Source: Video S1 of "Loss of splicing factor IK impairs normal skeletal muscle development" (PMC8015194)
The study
IK is a protein that takes part in pre-mRNA splicing. The authors use CRISPR/Cas9 to make zebrafish carrying an indel in exon 2 of the ik gene, predicted to give a very short, truncated protein, and compare homozygous knock-out (KO, -/-) embryos with wild type (WT) to ask what IK does during development.

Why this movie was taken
It is part of the basic description of the KO embryos, here their hearts. Two live embryos at 2 days post-fertilization are filmed side by side in one field: WT on the left, ik KO on the right, according to the caption. The images look like ordinary transmitted light; no fluorescent marker or stain is mentioned. The heads point up and the tails run out of the bottom of the frame. There are no labels, clock or scale bar in the frames shown, and the frame interval is not stated; about half of the file's 527 frames appear to be repeats.

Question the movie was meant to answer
How do the heart and heartbeat of an ik KO embryo compare with those of a WT embryo at 2 days post-fertilization?

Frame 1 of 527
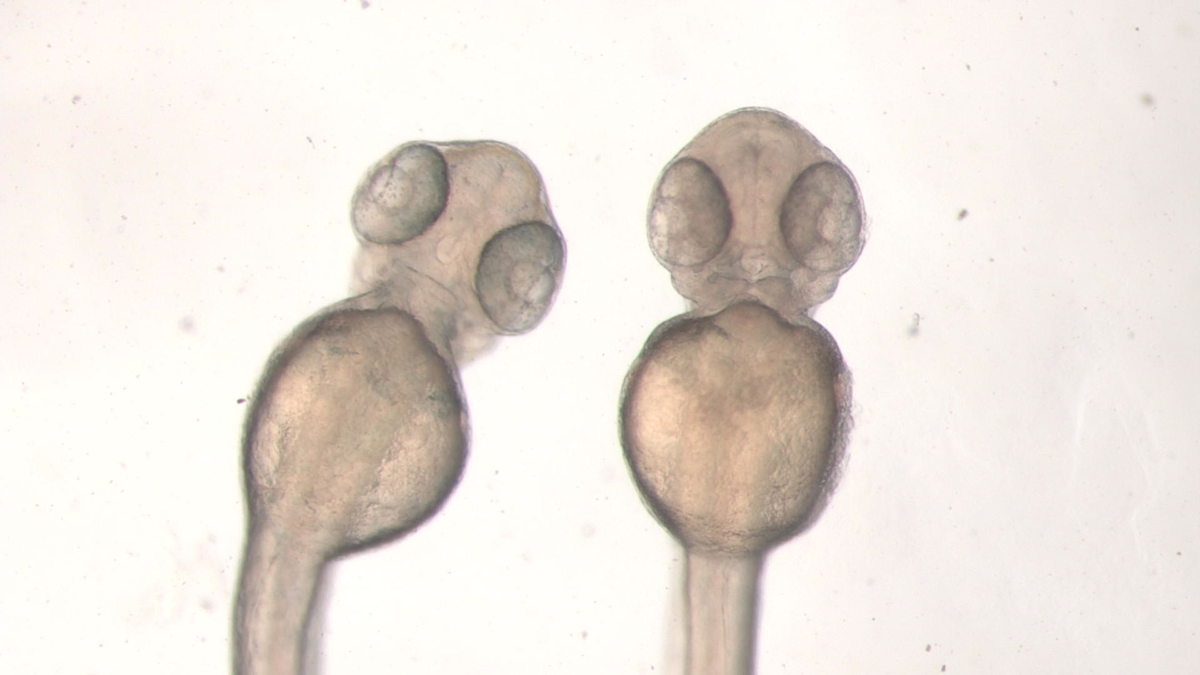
The system is the embryonic zebrafish heart at two days post-fertilization, when a normal heart has looped into an atrium and a ventricle and already drives blood through the body. In wild type, pacemaker cells at the venous inflow start each beat, the signal spreads through coupled cardiomyocytes, and calcium release makes the atrium and then the ventricle contract. Blood returns to the atrium across the yolk, so the heart sits between yolk and head. Embryos this small get much of their oxygen by diffusion and can survive for days with a weak heart.

IK helps the spliceosome process pre-mRNA, so its loss could impair many transcripts as maternal supplies run out. The test is whether the KO heart still forms, beats and fills like its sibling's.

Both embryos have formed a head, lensed eyes, a large yolk and a trunk, so early patterning went ahead without normal zygotic IK. The KO eyes look paler and somewhat narrower than WT, perhaps from delayed growth or pigmentation, although the WT is turned obliquely and the KO lies face-on. Neither shows gross pericardial swelling, but the chambers are hard to resolve in the thin tissue between head and yolk. A single frame cannot show rate, rhythm or flow.

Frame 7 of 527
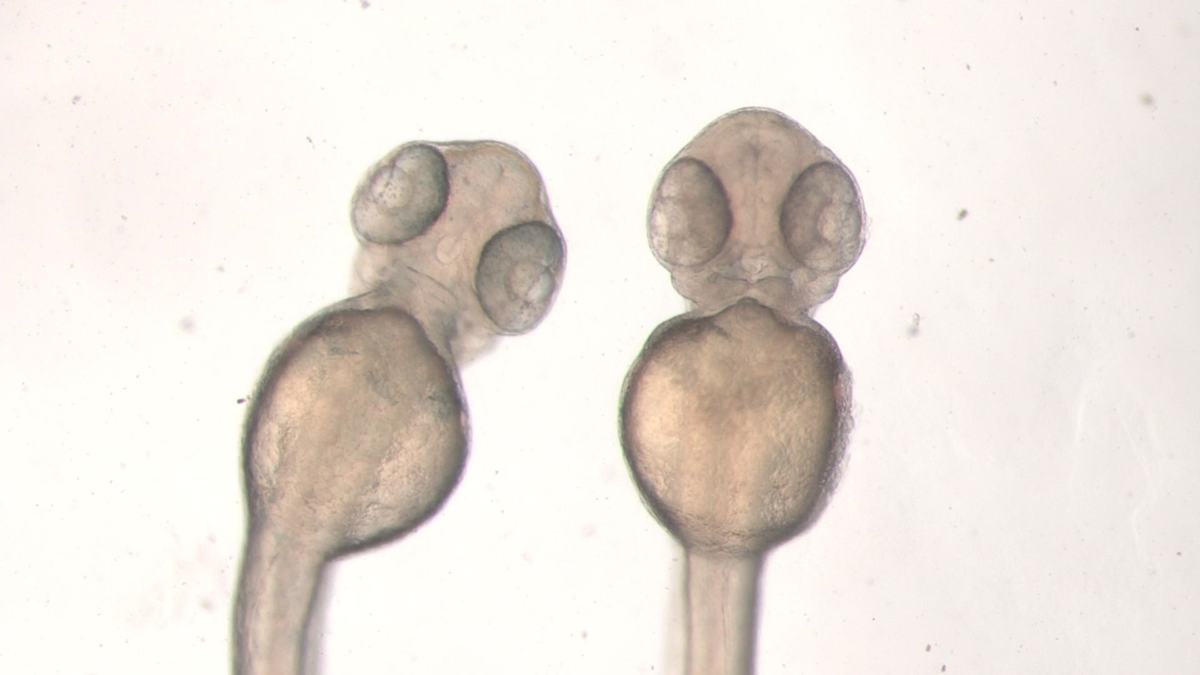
Both hearts are already beating. In WT, a lobe along the front flank of the yolk is faintly reddish first, then pales as a rounder lobe beside it, under the head, flushes at about frames 5 to 6 and begins to fade. Blood moving from one lobe into the next fits an atrium emptying into a ventricle. In the KO, the round lobe at the front tip of the yolk starts reddish and becomes pale and narrow by frame 7, as a blood-filled ventricle would on contracting. A 2-day zebrafish heart typically beats about two to three times per second, so this stretch holds less than one full beat of either heart.

The KO also has a reddish patch along one flank of its yolk, beside a ragged margin. The patch stays in place but its texture flickers, whereas the granular margin below it does not. Blood normally returns to the heart through the common cardinal veins over the yolk, so red cells moving through that channel are the likely cause.

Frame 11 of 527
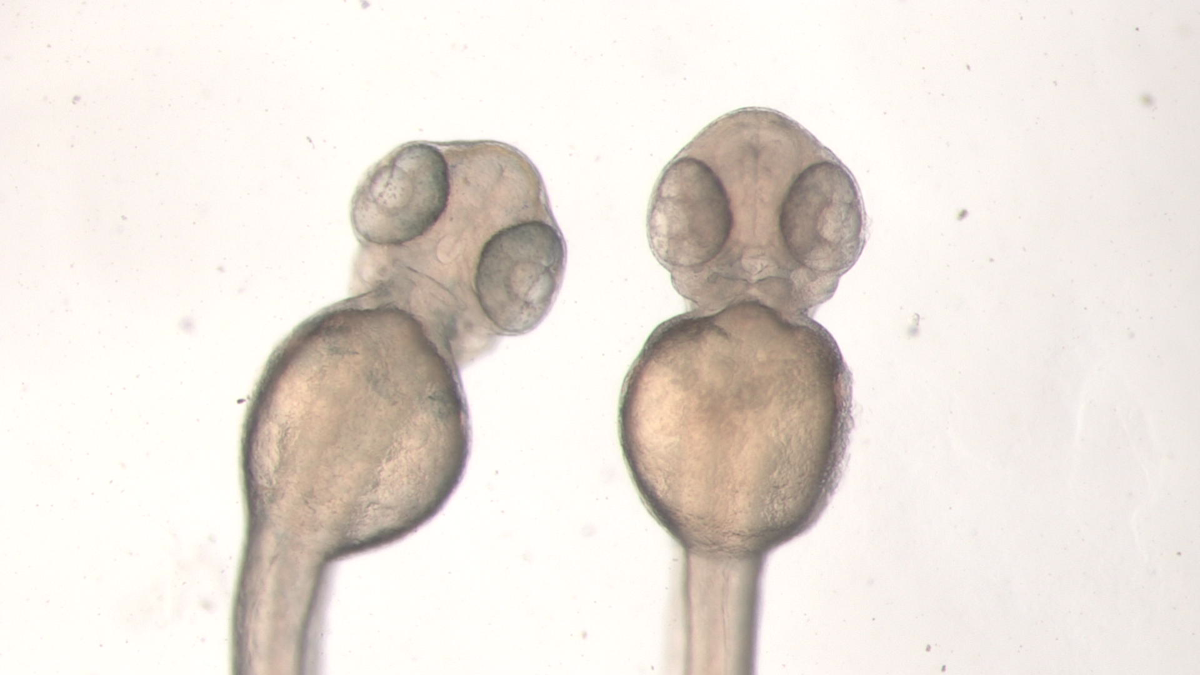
The KO heart refills. The round lobe over the front tip of the yolk goes from a narrow, pale peak to a broader, rounder and redder form, while the eyes and trunk stay still. At the same time a second lobe on the neighbouring flank, reddish at first, pales. Such an exchange fits an atrium handing blood to a ventricle better than a passive shift of the yolk, although it has been seen only once in full here.

The WT heart runs through about half a beat in the same frames. Its round lobe, just emptied, stays pale while the flank lobe reddens, so the WT atrium is probably filling. Four frames are too few to compare rates.

The KO's reddish flank patch keeps flickering in place, as blood cells passing through a common cardinal vein would. The granular margin below it stays fixed, so it is probably roughened yolk-sac skin rather than loose blood.

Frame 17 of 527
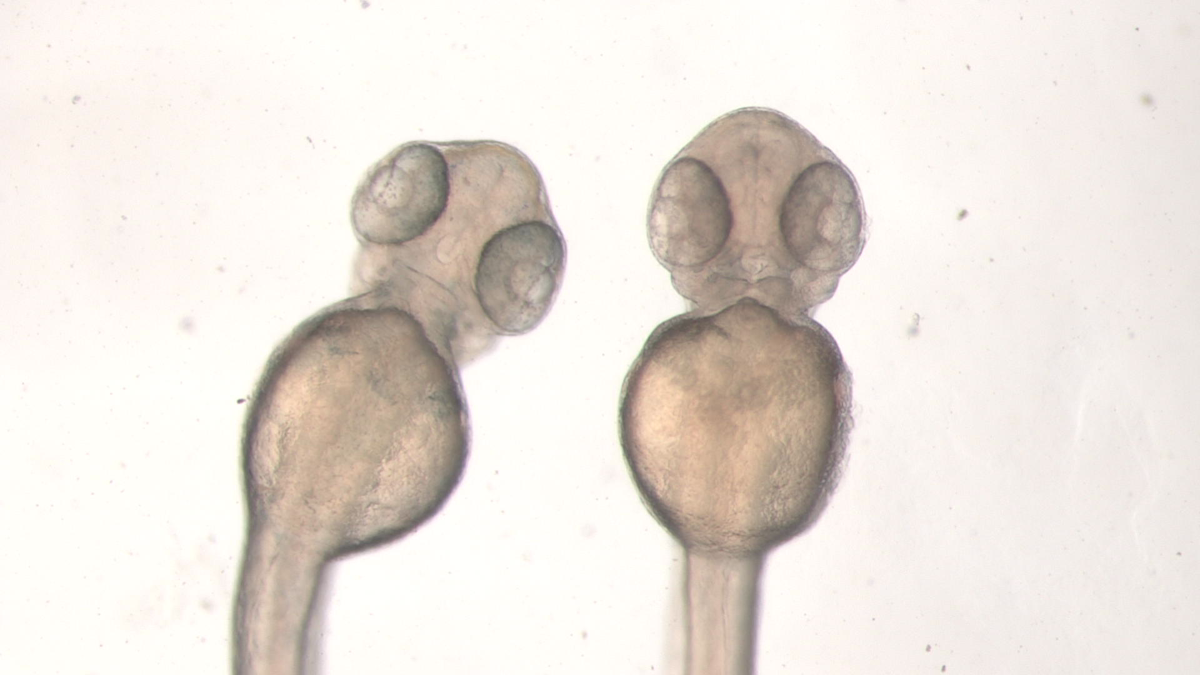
The KO heart is beating. The round lobe over the front tip of its yolk is reddest at about frame 13, shrinks to a small red core by frame 15 and ends pale and drawn up into a narrow peak, while the eyes, head and trunk stay nearly still. The rounded form is therefore the blood-filled phase and the peak the contracted one. As it empties, the flank lobe reddens again, the alternation expected of a ventricle and an atrium. KO cardiomyocytes evidently have enough working contractile and calcium-handling machinery to shorten, perhaps supported by maternal IK or its products.

The WT heart does the same in its oblique view: its round lobe flushes at frames 13 to 14, about eight frames after the previous flush, and pales again. The KO's filled phases are about ten to eleven frames apart, a first hint that its heart is slower, though one interval each is not proof.

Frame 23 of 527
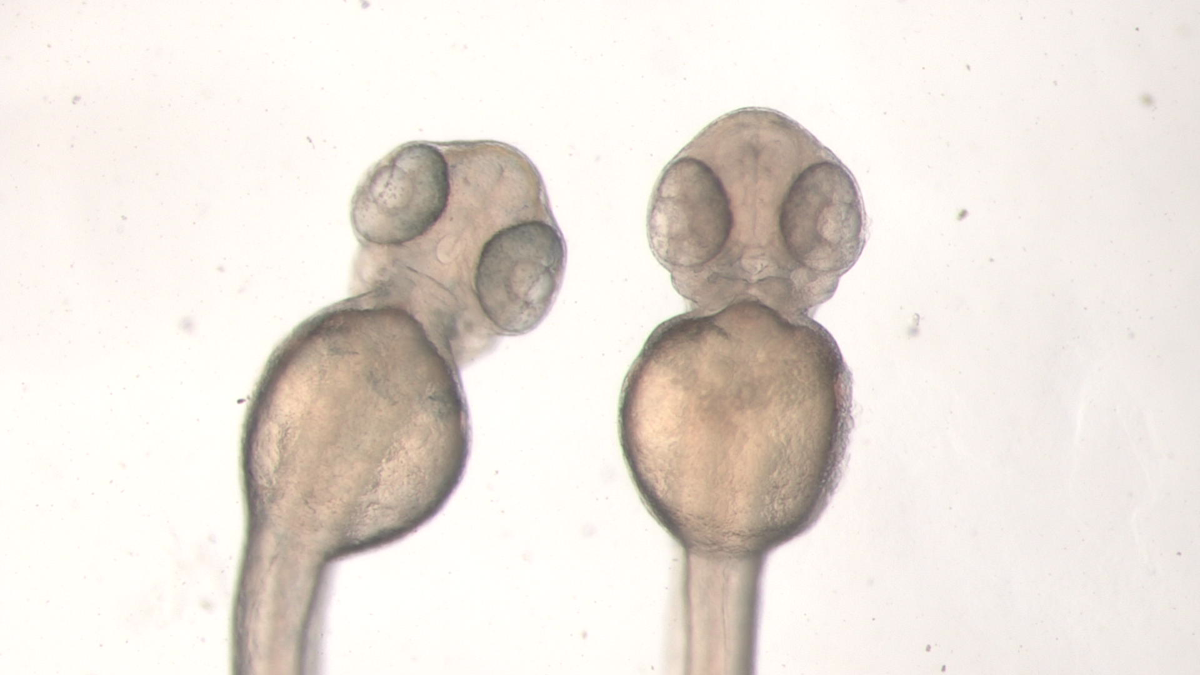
The KO heart fills once more. The flank lobe is at its reddest at about frames 19 to 20, then pales as the round lobe at the front tip of the yolk changes from a narrow peak to a fuller, reddish form, while the eyes, head and trunk hold nearly still. This repeats the earlier order, flank lobe first and round lobe second, which fits an atrium filling from the yolk veins and then loading the ventricle. The yolk is passive, so the force most likely comes from cardiomyocytes shortening nearby.

The WT heart passes through the same sequence, its round lobe flushing again at about frames 21 to 23. It has now flushed three times at roughly eight-frame intervals, against ten to eleven frames between KO flushes, so the KO heart is probably the slower of the two.

The KO's flank patch goes on flickering without spreading, consistent with red cells passing through it.

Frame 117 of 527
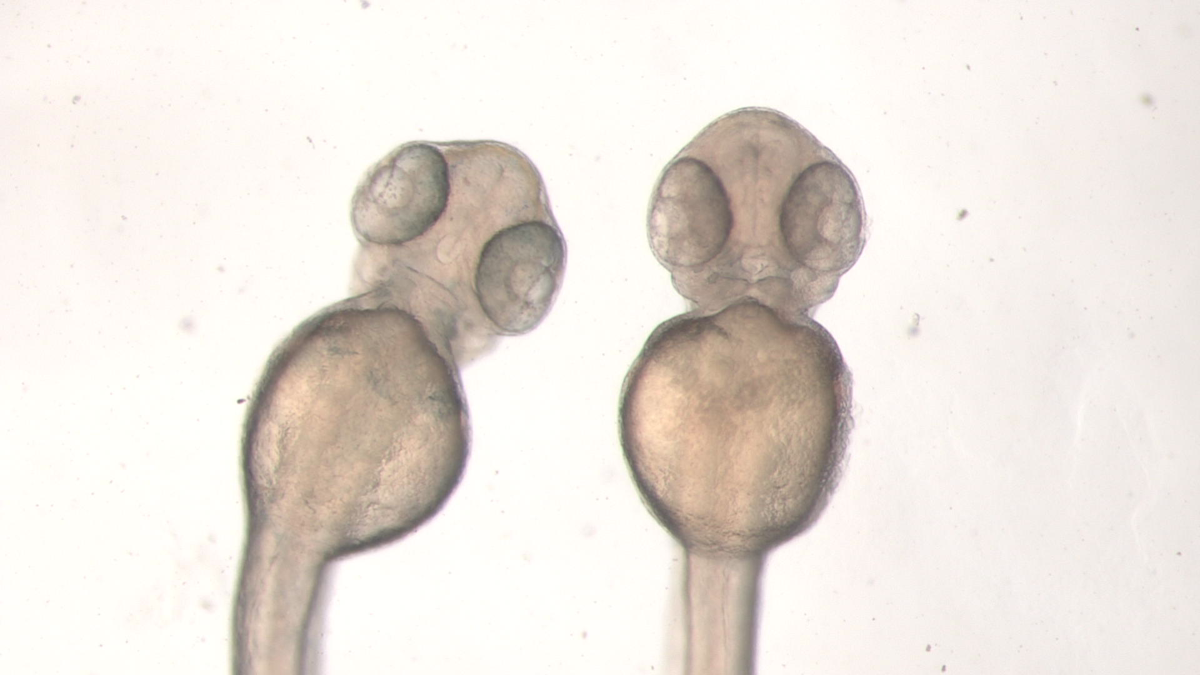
Both hearts beat steadily, and the KO heart is clearly slower. Over these 94 frames the WT heart completes about 11.5 beats and the KO heart about 8.7, or one beat per 8.2 and 10.8 frames. The two embryos share one field, so they share the frame interval and presumably the temperature. The difference therefore lies in the embryos and points to slower pacemaking in the KO, although its cause is not shown.

In each heart two neighbouring lobes redden in alternation, the flank lobe and then the round one, so atrium and ventricle probably both fill and remain coordinated.

Blood also circulates in the KO. Fine texture streams across its yolk from both flanks toward the midline and the heart's inflow, as it does in WT. Such directed motion excludes simple pooling. The KO shows no new pericardial swelling.

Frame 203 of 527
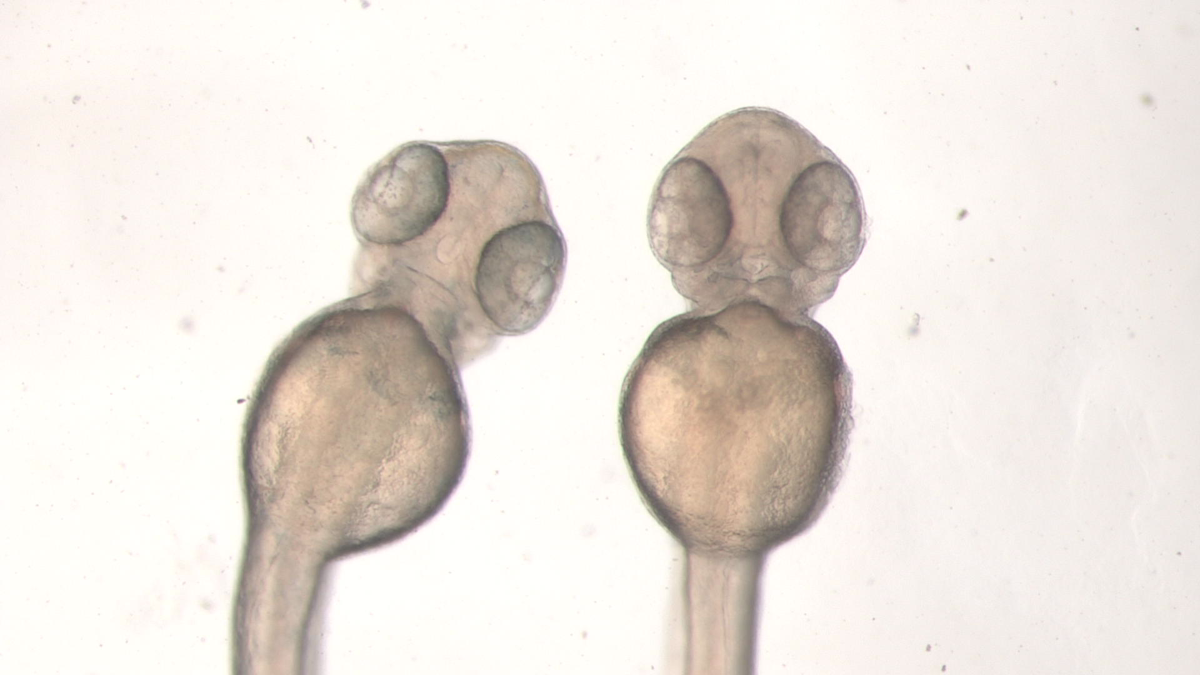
Both hearts keep their rhythm with no visible change in condition. The WT heart beats about 10.5 times over this interval and the KO heart about 8.1, so the KO stays slower by roughly a quarter. In the KO, the round lobe at the front tip of the yolk still alternates between a paler, contracted form and a fuller, redder one, in step with the opposite change in the flank lobe. The size of this swing has not fallen, so contraction is probably being sustained as well as pacing, although wall motion is too small to give a stroke volume.

Red cells continue to stream over the yolk toward the heart in both embryos, and the KO's flank patch keeps flickering beside a fixed granular margin. No swelling appears around the KO heart. It is slow, but not visibly failing.

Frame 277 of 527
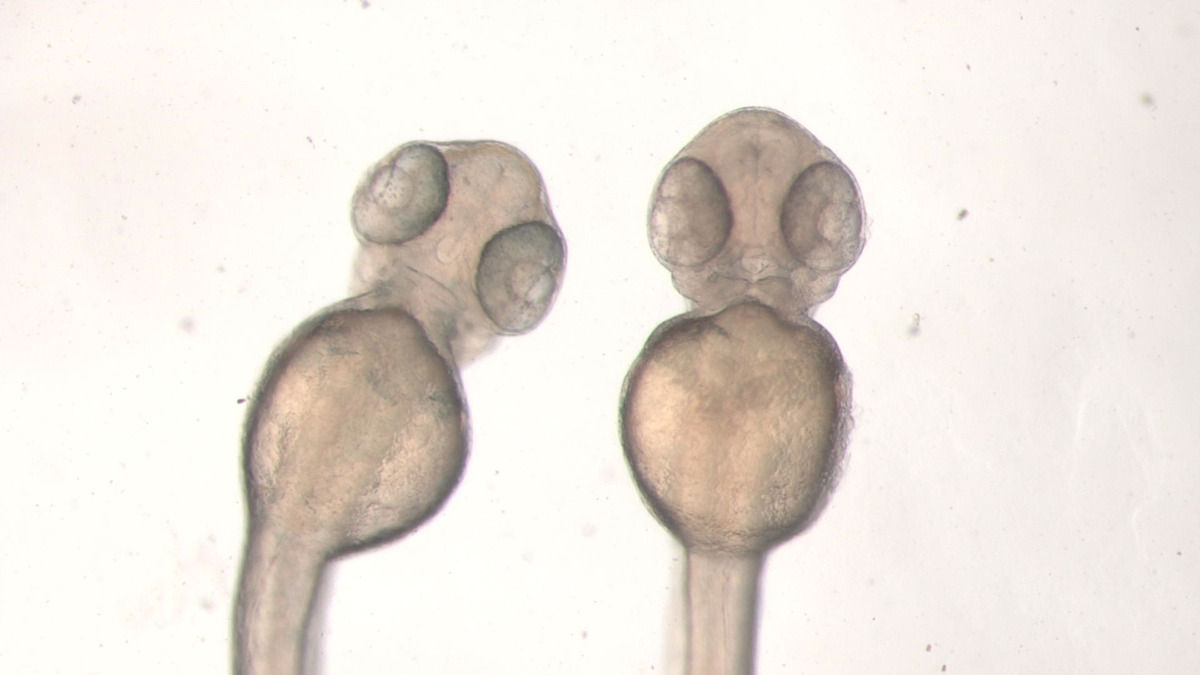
Both hearts remain in the same steady state. The WT heart completes about nine beats in these 74 frames and the KO heart about seven, unchanged from before, so the KO pacemaker is set slower rather than running down. Over the front tip of the KO yolk the round lobe goes on filling with blood and paling, opposite in phase to the flank lobe, while the head and trunk hold nearly still. The swing is as large as earlier, so contraction has not visibly weakened.

No fluid has built up around the KO heart. Its flank patch neither spreads nor clears, but it flickers throughout, and blood texture elsewhere on the yolk still moves toward the inflow. Steady flow with inflow matching outflow explains this better than pooled blood. The amount pumped per beat cannot be measured in either embryo.

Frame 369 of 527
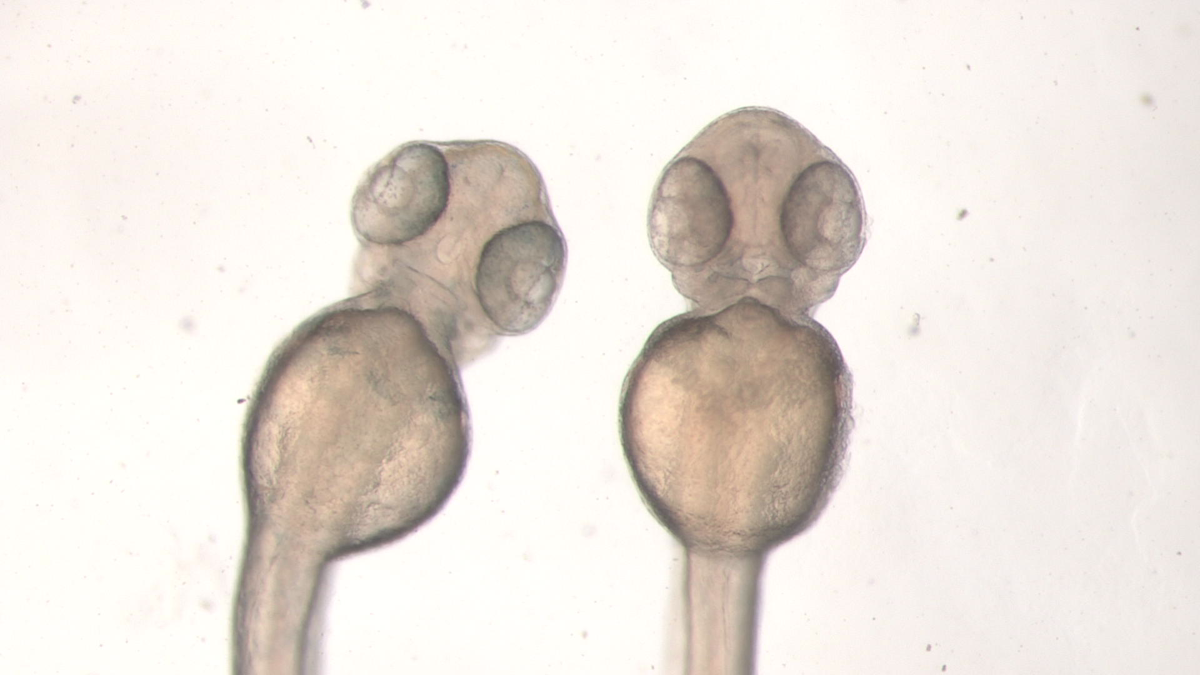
Both rhythms are regular, and the KO remains the slower. In the tissue over the front tip of the KO yolk, the round lobe passes from a narrow, pale peak to a fuller, redder form and back about every 10.7 frames, with beat intervals staying within about a frame of one another. The WT heart beats about every 8.2 frames, just as evenly, giving about 11 WT beats to 8.6 KO beats over this interval. No pause or dropped beat appears in either, which argues against conduction block or gross arrhythmia as the reason for the low KO rate and leaves slower pacemaker firing as the simplest explanation.

The KO's flank patch still flickers, blood still streams over its yolk toward the heart, and no swelling develops. Circulation therefore continues at the slower rate. Without a known frame interval, neither rate can be given in beats per minute from the movie alone.

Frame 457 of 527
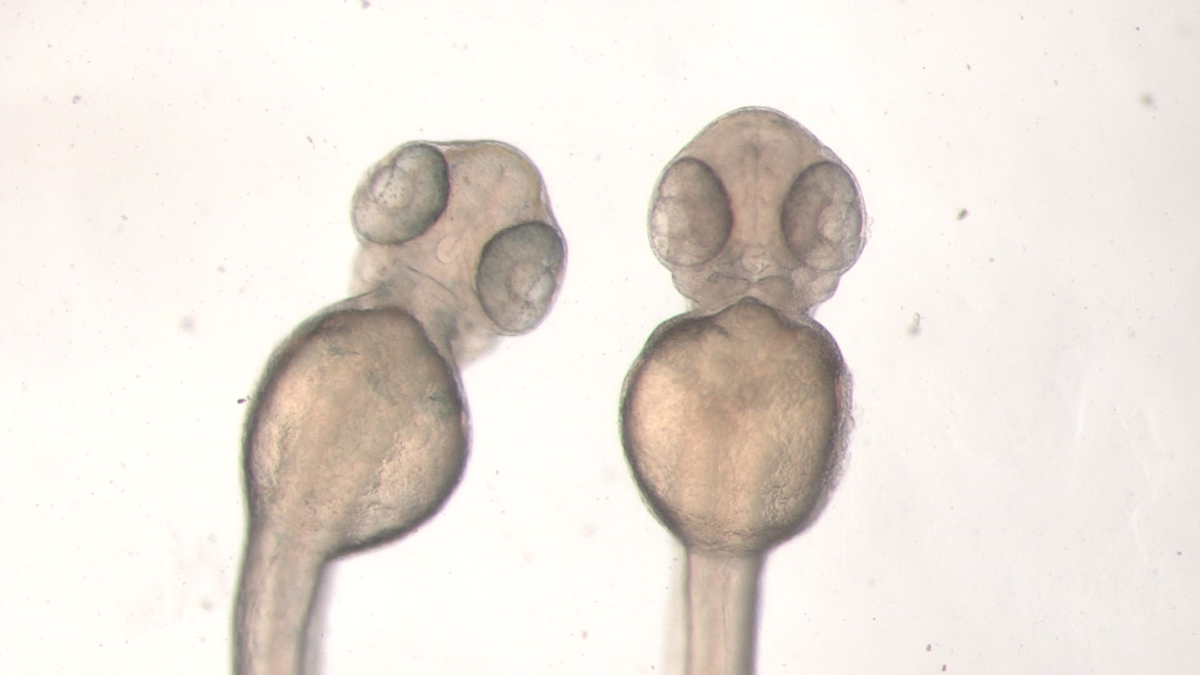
Neither heart shows any sign of tiring. The KO beats about every 10.9 frames and WT about every 8.2, giving roughly eight beats to nearly eleven over this interval, so the gap between them has neither closed nor widened clearly. At the front tip of the KO yolk the round lobe still swings from a paler peak to a fuller, redder form and back, with the flank lobe changing in the opposite sense. This recurring exchange supports blood passing from atrium to ventricle on each beat, although focus shifts may add to the change in tint.

The KO shows no new swelling around the heart. Its flank patch goes on flickering next to a fixed granular margin, and blood texture keeps moving across the yolk toward the inflow, so the slow heart is still driving flow. Equal contraction strength in the two embryos is not shown, because they lie at different angles.

